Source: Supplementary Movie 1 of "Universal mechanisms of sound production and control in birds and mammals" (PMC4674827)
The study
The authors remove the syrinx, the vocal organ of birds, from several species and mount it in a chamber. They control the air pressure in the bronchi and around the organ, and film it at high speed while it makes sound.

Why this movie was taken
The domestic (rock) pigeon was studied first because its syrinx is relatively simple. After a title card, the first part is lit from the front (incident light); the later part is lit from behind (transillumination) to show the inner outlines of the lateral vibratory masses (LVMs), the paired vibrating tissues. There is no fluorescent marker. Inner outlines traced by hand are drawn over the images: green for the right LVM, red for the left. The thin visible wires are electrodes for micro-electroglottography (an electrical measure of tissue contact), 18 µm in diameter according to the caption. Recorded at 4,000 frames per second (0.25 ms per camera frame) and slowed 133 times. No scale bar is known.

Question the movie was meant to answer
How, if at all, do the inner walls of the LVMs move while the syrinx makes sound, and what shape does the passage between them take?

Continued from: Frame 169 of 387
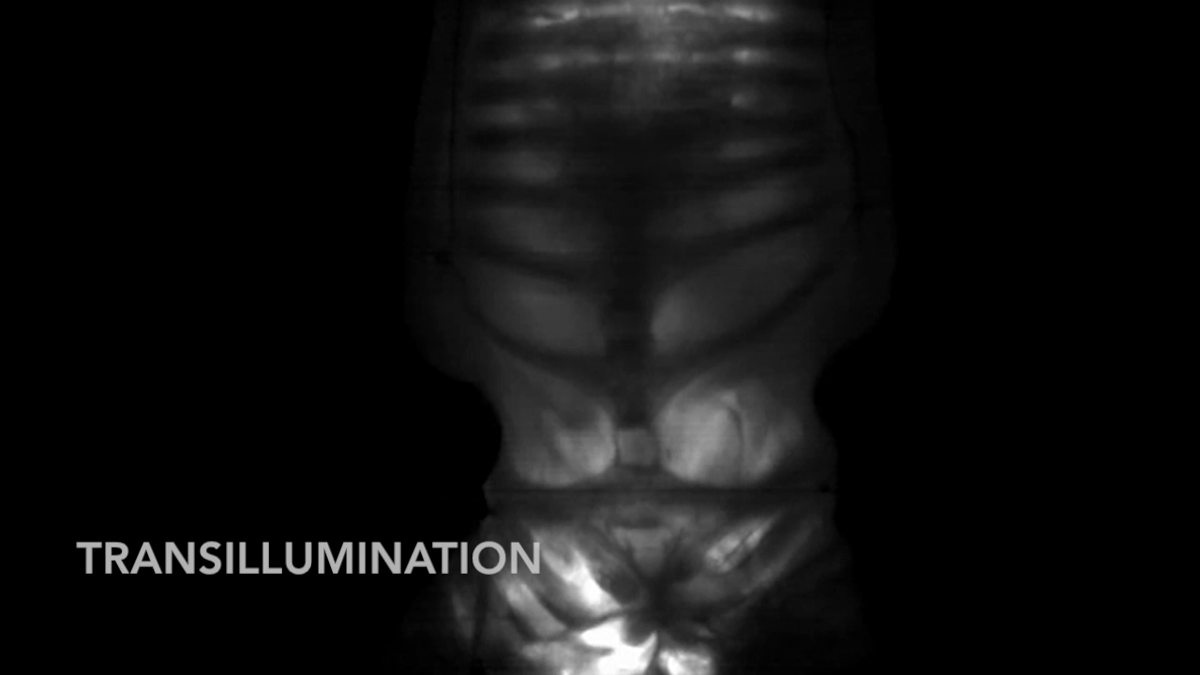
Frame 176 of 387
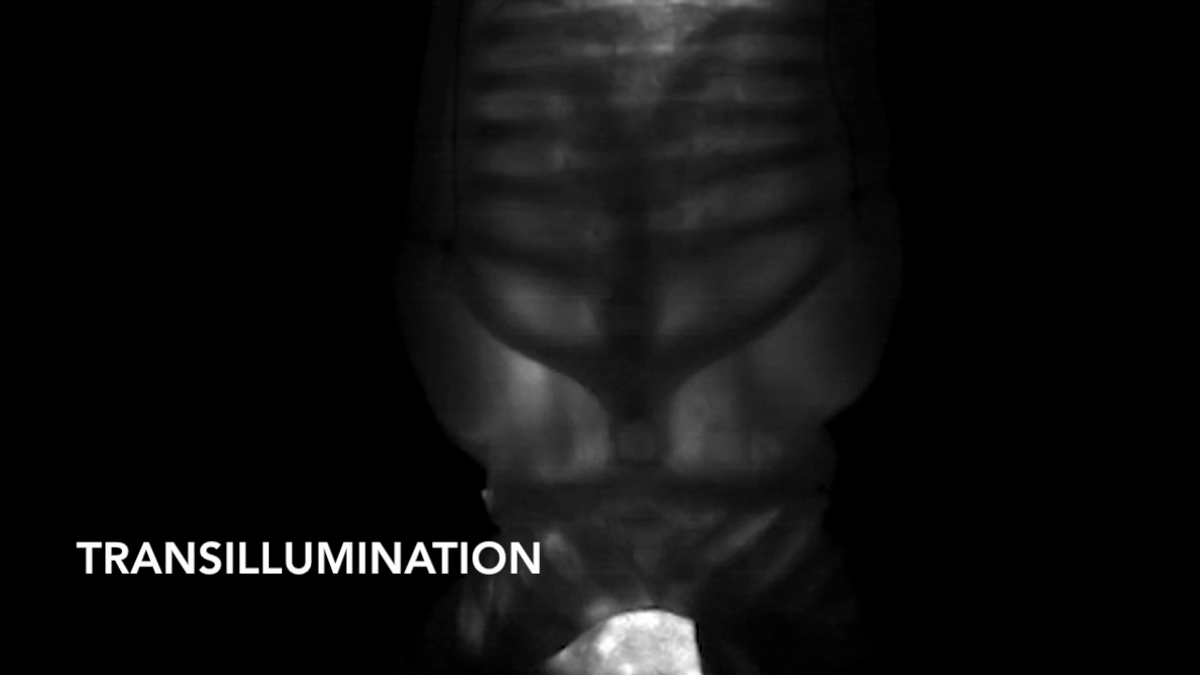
The pigeon syrinx enters its filling phase, and the passage between the LVMs appears to shift from opening toward closing, starting at the bronchial end. As the outer bulge spreads from the tracheal shoulders toward the bronchi, one side slopes smoothly into the waist while the other keeps a sharp notch, repeating the earlier lag. Beside the midline, the lit patches lengthen to the forked arm, then narrow and fade, while a separate patch brightens higher and farther out on the leading side. If the inner strips mark lumen, the LVMs are approaching upstream while still parted downstream, a diverging passage opposite to the opening shape. No sealed contact is visible, and the bulging wall may also change transmission. The curved dark line fades away, so it was probably a mobile fold.

My earlier remark about steady bronchial brightness no longer holds: the bronchi dim, their creases smooth out, and a bright gap opens between them. Their walls may be withdrawing as air escapes and bronchial pressure falls, though wall tilt could contribute.

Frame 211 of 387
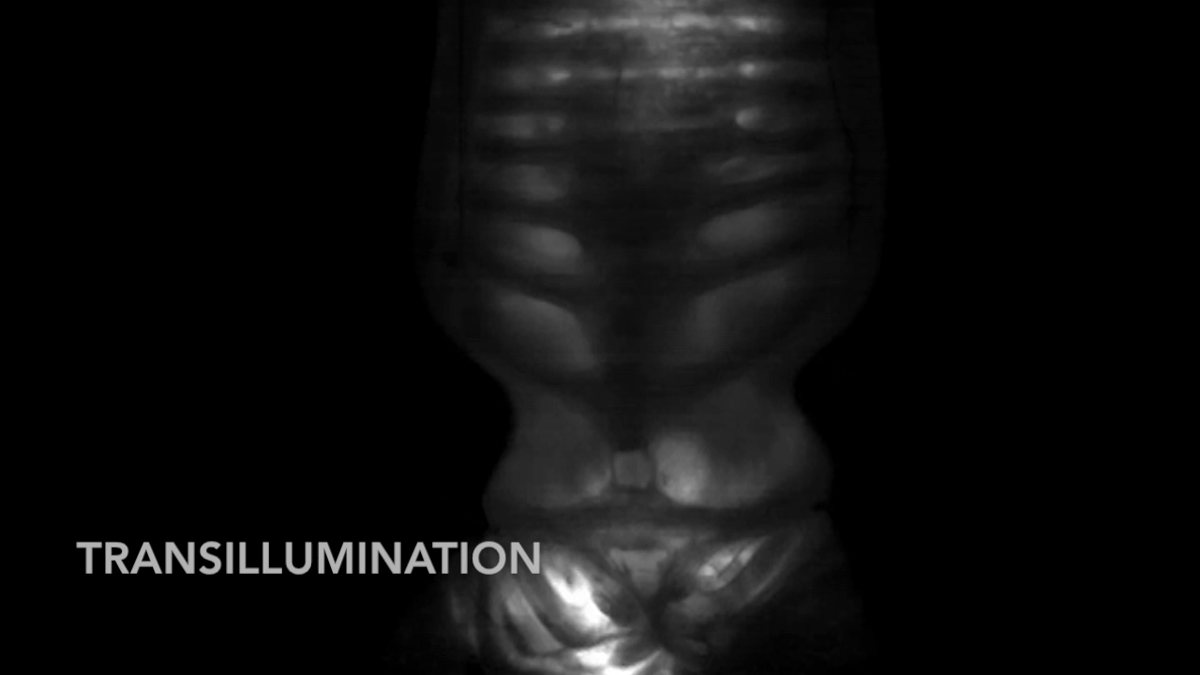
The syrinx repeats its cycle, and the sequence strengthens the idea of a wave running along the inner walls from bronchi to trachea. With the waist pinched, light passes beside the midline only at the bronchial end. It then widens, reaches the forked arm, and lingers near that arm on one side after fading upstream. If it marks lumen, the LVMs open and close bronchial end first. The windows between the tracheal rings brighten last, as the ridged wall narrows, so they may report wall thickness or tilt instead. The curved dark line returns at the same phase, supporting a recurring fold.

The bronchi separate as the inner strips lengthen, then swell back together once these fade. Bronchial pressure could be falling while air escapes and rebuilding behind nearly closed LVMs, though full contact remains unproven.

Similar phases recur slightly more than 23 frames apart, near 170 Hz, so my 190–200 Hz estimate applies only to the front-lit recording; pressure or tension may have differed.

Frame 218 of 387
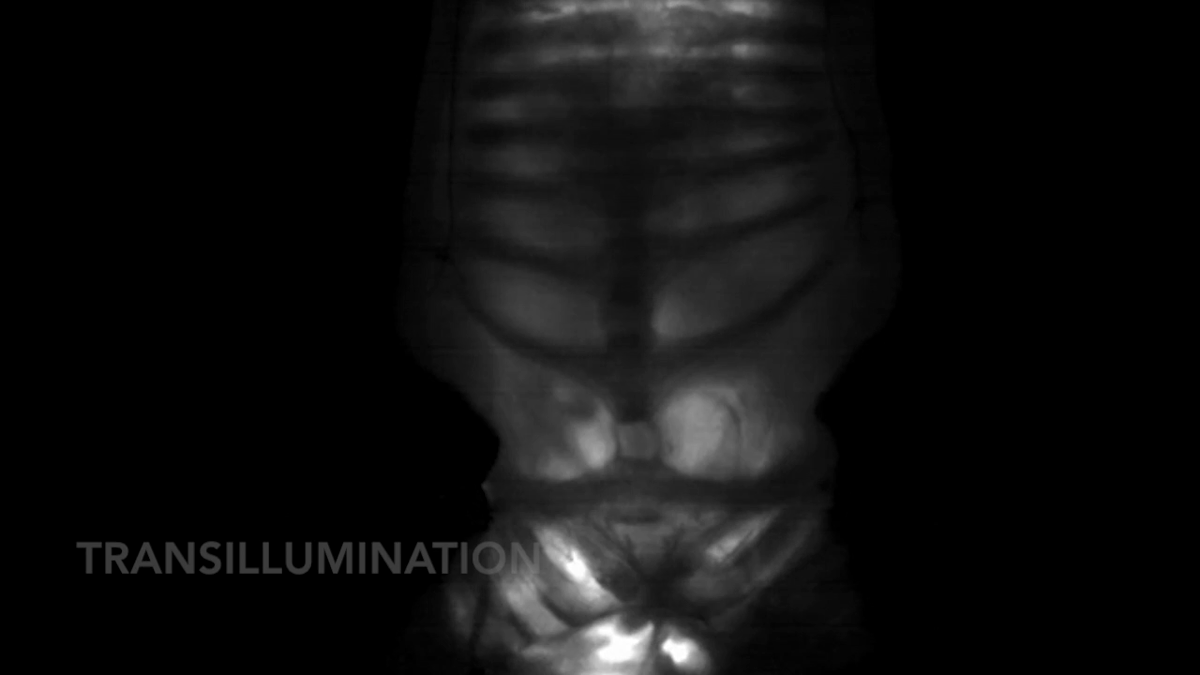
The passage between the LVMs probably goes through its opening phase again, starting at the bronchial end. While the waist stays pinched and the tracheal shoulders swell, the lit strip beside the midline widens toward the forked arm within about 1 ms. Light then appears beside the midline just beyond that arm, consistent with the opening reaching the tracheal side.

On the leading side, the dark zone between this strip and a second one near the outer wall shrinks into the curved dark line. The line is therefore probably the edge or crease of moving tissue, and the outer strip may be thinned wall rather than lumen. The other side first lights in two streaks, then only near the midline, so the LVMs are not in step.

I called the midline bar stationary, but here it shifts toward the trachea with the rings and arms, so the frame moves lengthwise, perhaps pushed by pressure. This could also alter bronchial brightness, making my falling-pressure reading less secure. Contact remains unproven.

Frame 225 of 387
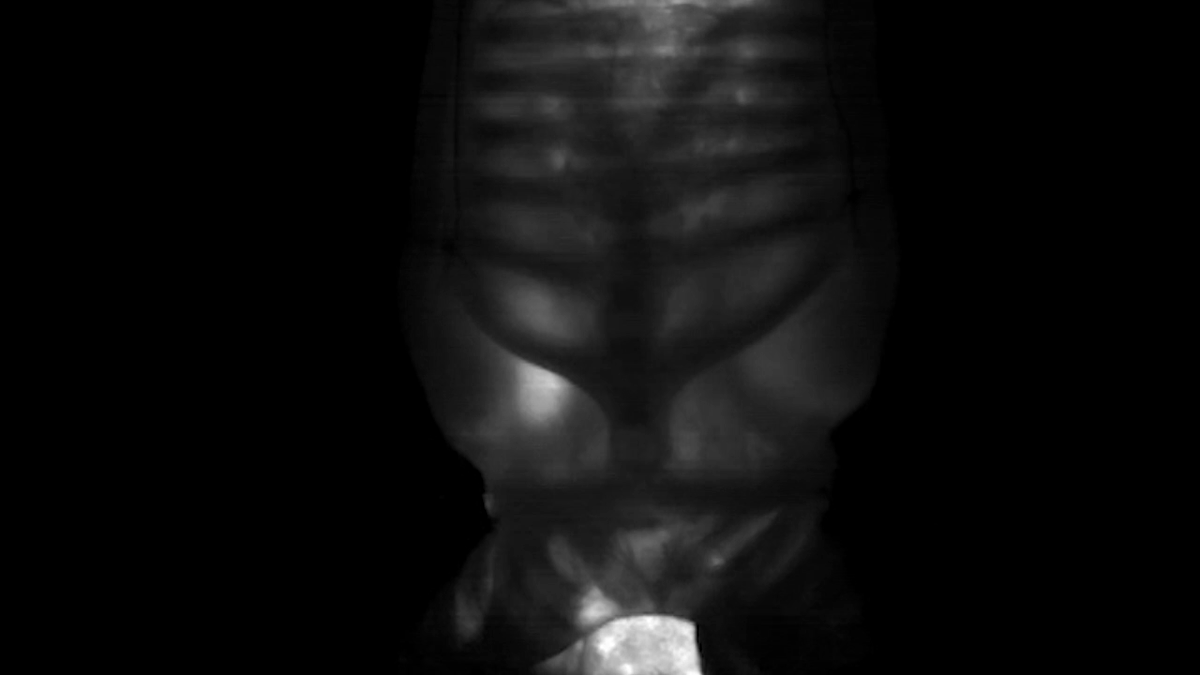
The pigeon syrinx moves from opening into the early closing phase, with the passage between the LVMs probably narrowing at the bronchial end first. Over about 1.75 ms, the strips beside the midline narrow and fade, while on one side a faint streak beneath the forked arm grows into a bright patch farther out. If both mark lumen, the passage now diverges toward the trachea. However, the membrane-covered gap at the foot of the midline bar dims as well, so less light may be arriving from behind, and the stretched, bulging wall may transmit more; contact remains unproven.

The bronchi part within about 0.5 ms while the strips are still bright, then keep their gap as these fade. Rapid pressure relief through an open passage would fit.

My "leading side" label was inconsistent: the side with the larger early opening keeps its outer notch, while the opposite outer wall smooths first. The outer wall is therefore a poor guide to LVM timing.

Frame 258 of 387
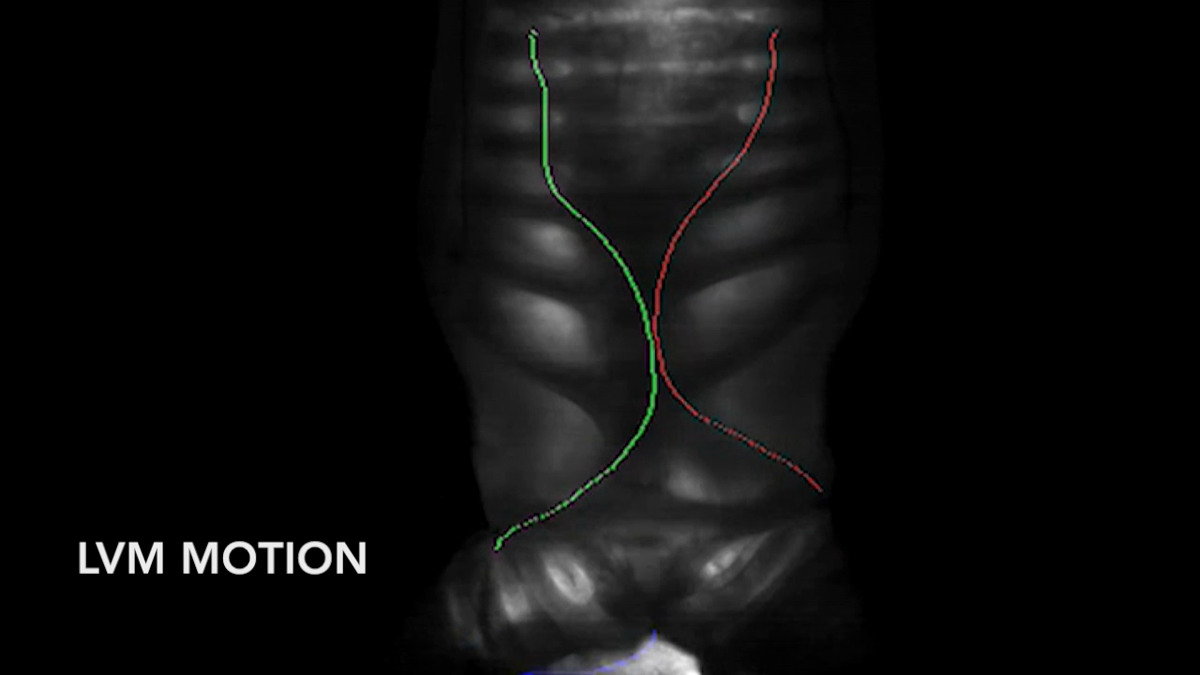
The pigeon's LVMs close the airway between them: once the inner walls are traced, they swing from well apart to touching or nearly touching along a short stretch behind the forked arms. After the usual pinch and reopening, both walls start gently bowed, with the narrowest level on the tracheal side of the fork. Over 1.5 ms that narrowing moves toward the bronchi, leaving a passage that diverges toward the trachea, the closing shape suspected earlier. The right LVM reaches the midline first; the left follows, and the two meet about 1.25 ms later. The tracings are manual, so they suggest contact without proving a seal.

The outlines also correct me: the bright patch farther out under the arm lies outside the traced passage, within the LVM, so it was not lumen. The midline strips do fall inside it. Closure was hidden because the walls meet behind the opaque midline bar. On the bronchial side they already flare widely, and a new patch there fits air loading the walls before the next opening.

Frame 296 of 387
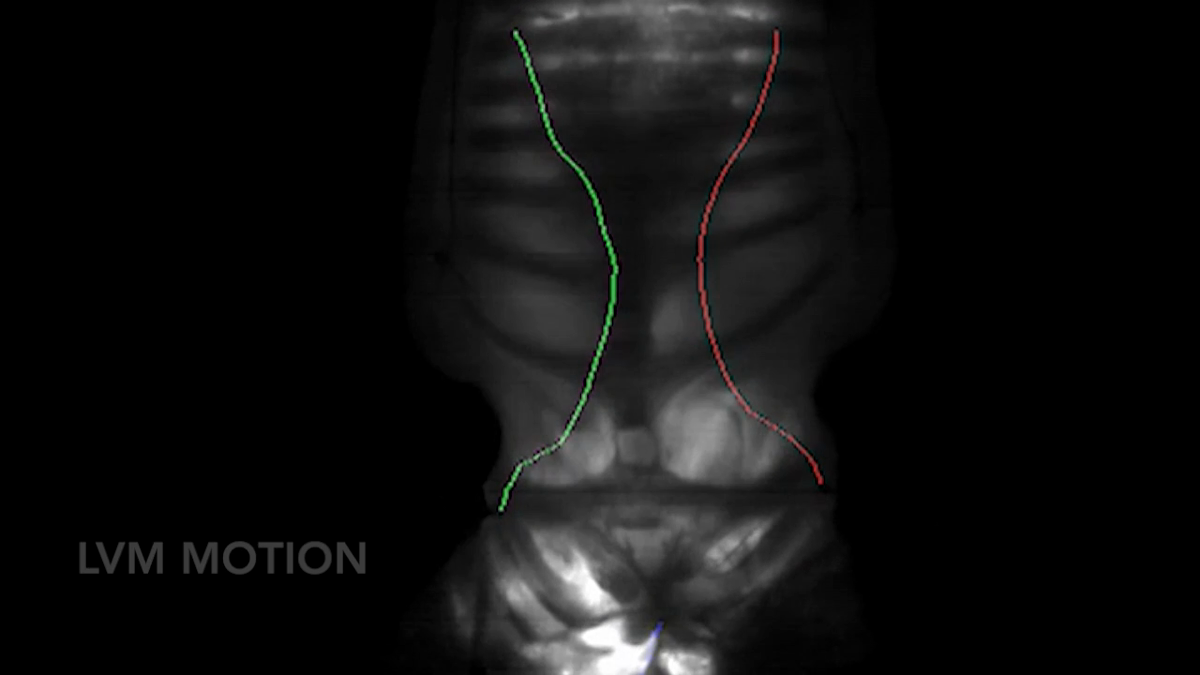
The LVMs part, close again, peel apart from the bronchial end and reopen, so the inner walls carry a wave from bronchi to trachea. As they part, the passage is broad at the bronchial end and narrowest on the tracheal side. About 3 ms later the narrowing lies near the bronchi, and the passage diverges toward the trachea. The walls then meet, or nearly meet, below the fork, and within another 2 ms the contact sits above it while the walls flare upstream. This converging-then-diverging cycle is how mammalian vocal folds draw energy from airflow, though pressure on the walls is not measured here.

The bronchi swell together while contact persists, supporting pressure building behind closed LVMs. The waist has pinched by then, so tissue is probably being displaced toward the trachea.

One correction: lit bronchial patches mark upstream flare, not necessarily an open passage, since they appear while the walls still touch. The traced cycle takes about 26 frames, near 150 Hz rather than 170, if playback speed is unchanged.

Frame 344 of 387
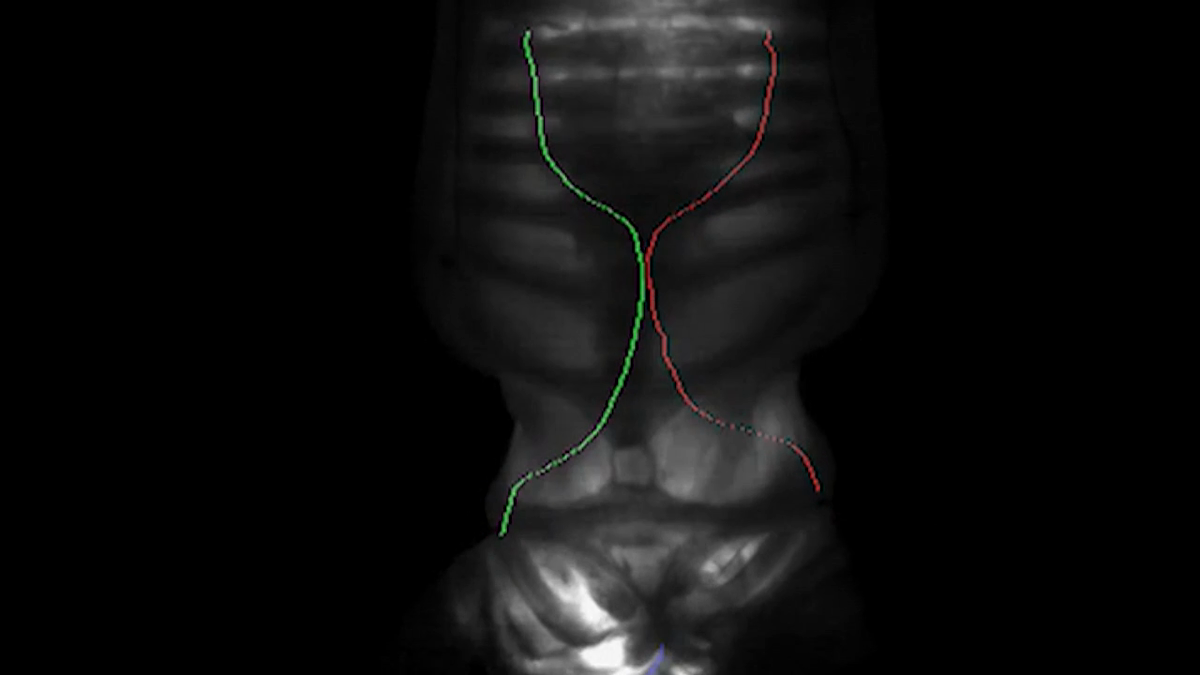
The LVMs complete almost two more cycles, each with the same wave: they open with the narrowing on the tracheal side, close with it nearer the bronchi, then meet. During contact, the meeting zone moves toward the trachea as the walls peel apart upstream. Matching shapes recur about 26 frames apart, roughly 150 Hz. The walls are touching or nearly so across about 2 ms, again about a third of the cycle, so airflow is probably chopped into pulses, although a seal is unproven.

A third hand-drawn line, not identified in the caption, probably follows the right bronchus's thin medial wall. It lies at the crotch between the bronchi during contact. As the LVMs near their widest it swings outward, and early in closing its tracing reaches the right LVM's lower end; it stays outward until the walls meet and then returns. The bronchus may therefore partly collapse as air escapes and refill behind closed LVMs. This strengthens my pressure interpretation and suggests a second, upstream narrowing.

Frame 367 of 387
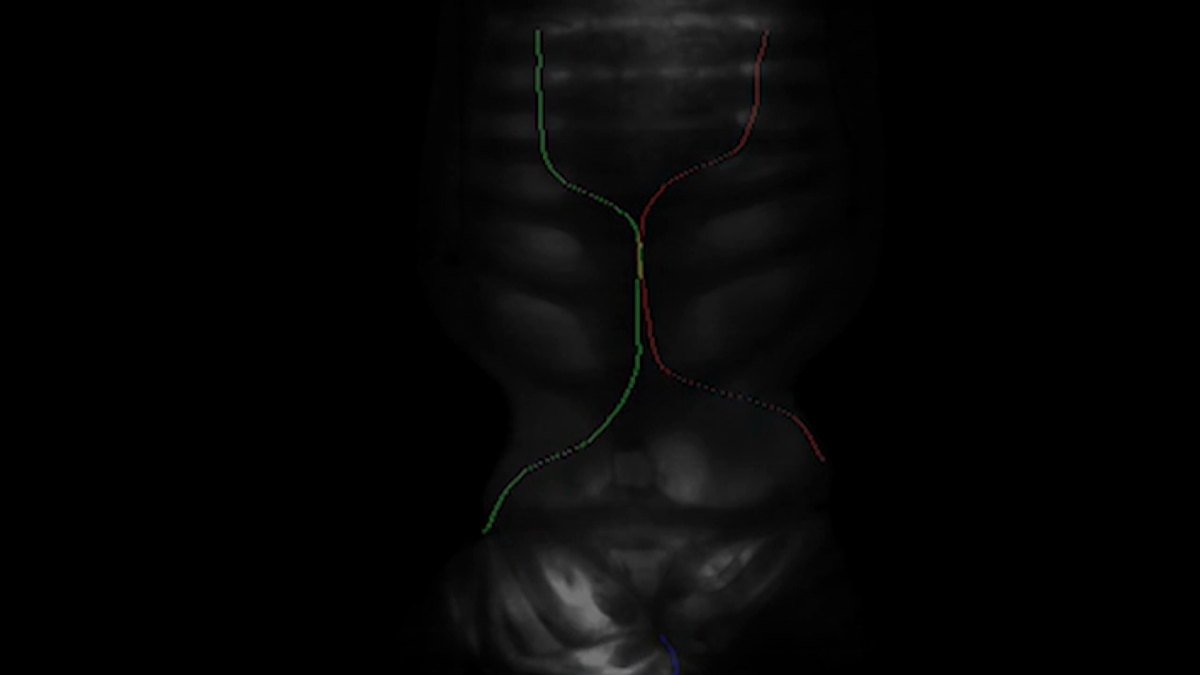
The LVMs complete almost one more full cycle, again as a wave running from bronchi to trachea. From near contact they part within about 2 ms, narrowest on the tracheal side of the fork. They close over a similar time with the narrowing nearer the bronchi, and touch there. Within another 1 ms the contact moves tracheally while the walls flare upstream.

The two sides share the rhythm but not the excursion. The left LVM swings farther from the midline and reaches it after the right, and it peels away more abruptly below the contact. Unequal tension or mounting could explain this, yet flow still entrains both masses at one frequency.

The right bronchus's presumed medial wall lies far outward while the LVMs are open. During contact it returns to the crotch and bows toward the opposite bronchus, as expected if pressure rebuilds behind closed LVMs.

Tissue and tracings dim together in an editing fade, so the final darkness does not signal vibration dying away.

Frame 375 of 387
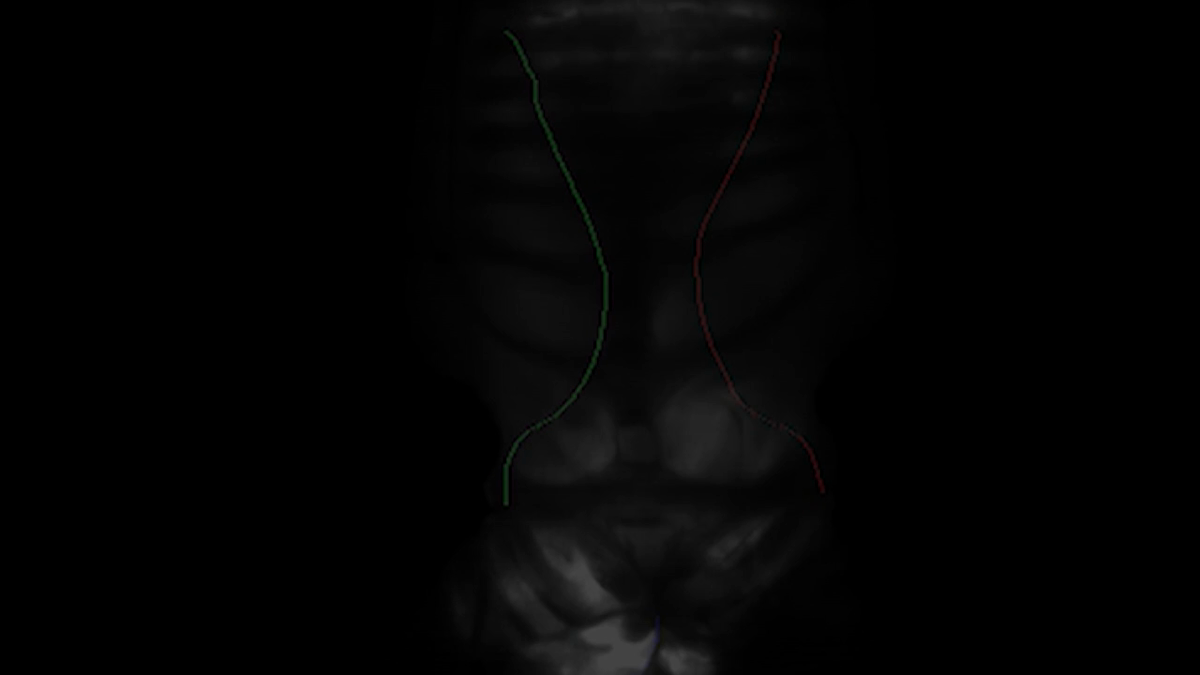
The LVMs break contact and open again in one nearly steady outward swing. About half of the present gap has formed after 1 ms and the rest follows over the next 1 ms, with only slight slowing near the end. That would fit pressure behind the masses pushing them apart, with tissue recoil only beginning to check the motion. The left LVM again moves farther from the midline than the right.

The parting walls still enclose a passage converging from wide bronchial flares, but the steep steps on the tracheal side smooth into slopes. The ribbed frame and midline bar shift toward the trachea while the narrowest level moves the other way, so it is already drifting toward the bronchi, a likely prelude to the diverging closing shape.

The right bronchus's presumed medial wall swings back from its bow toward the opposite bronchus, and a bright gap widens between the bronchi. Both fit bronchial pressure falling as air escapes, although the lengthwise shift could contribute. The fade continues, so dimming says nothing about vibration strength.

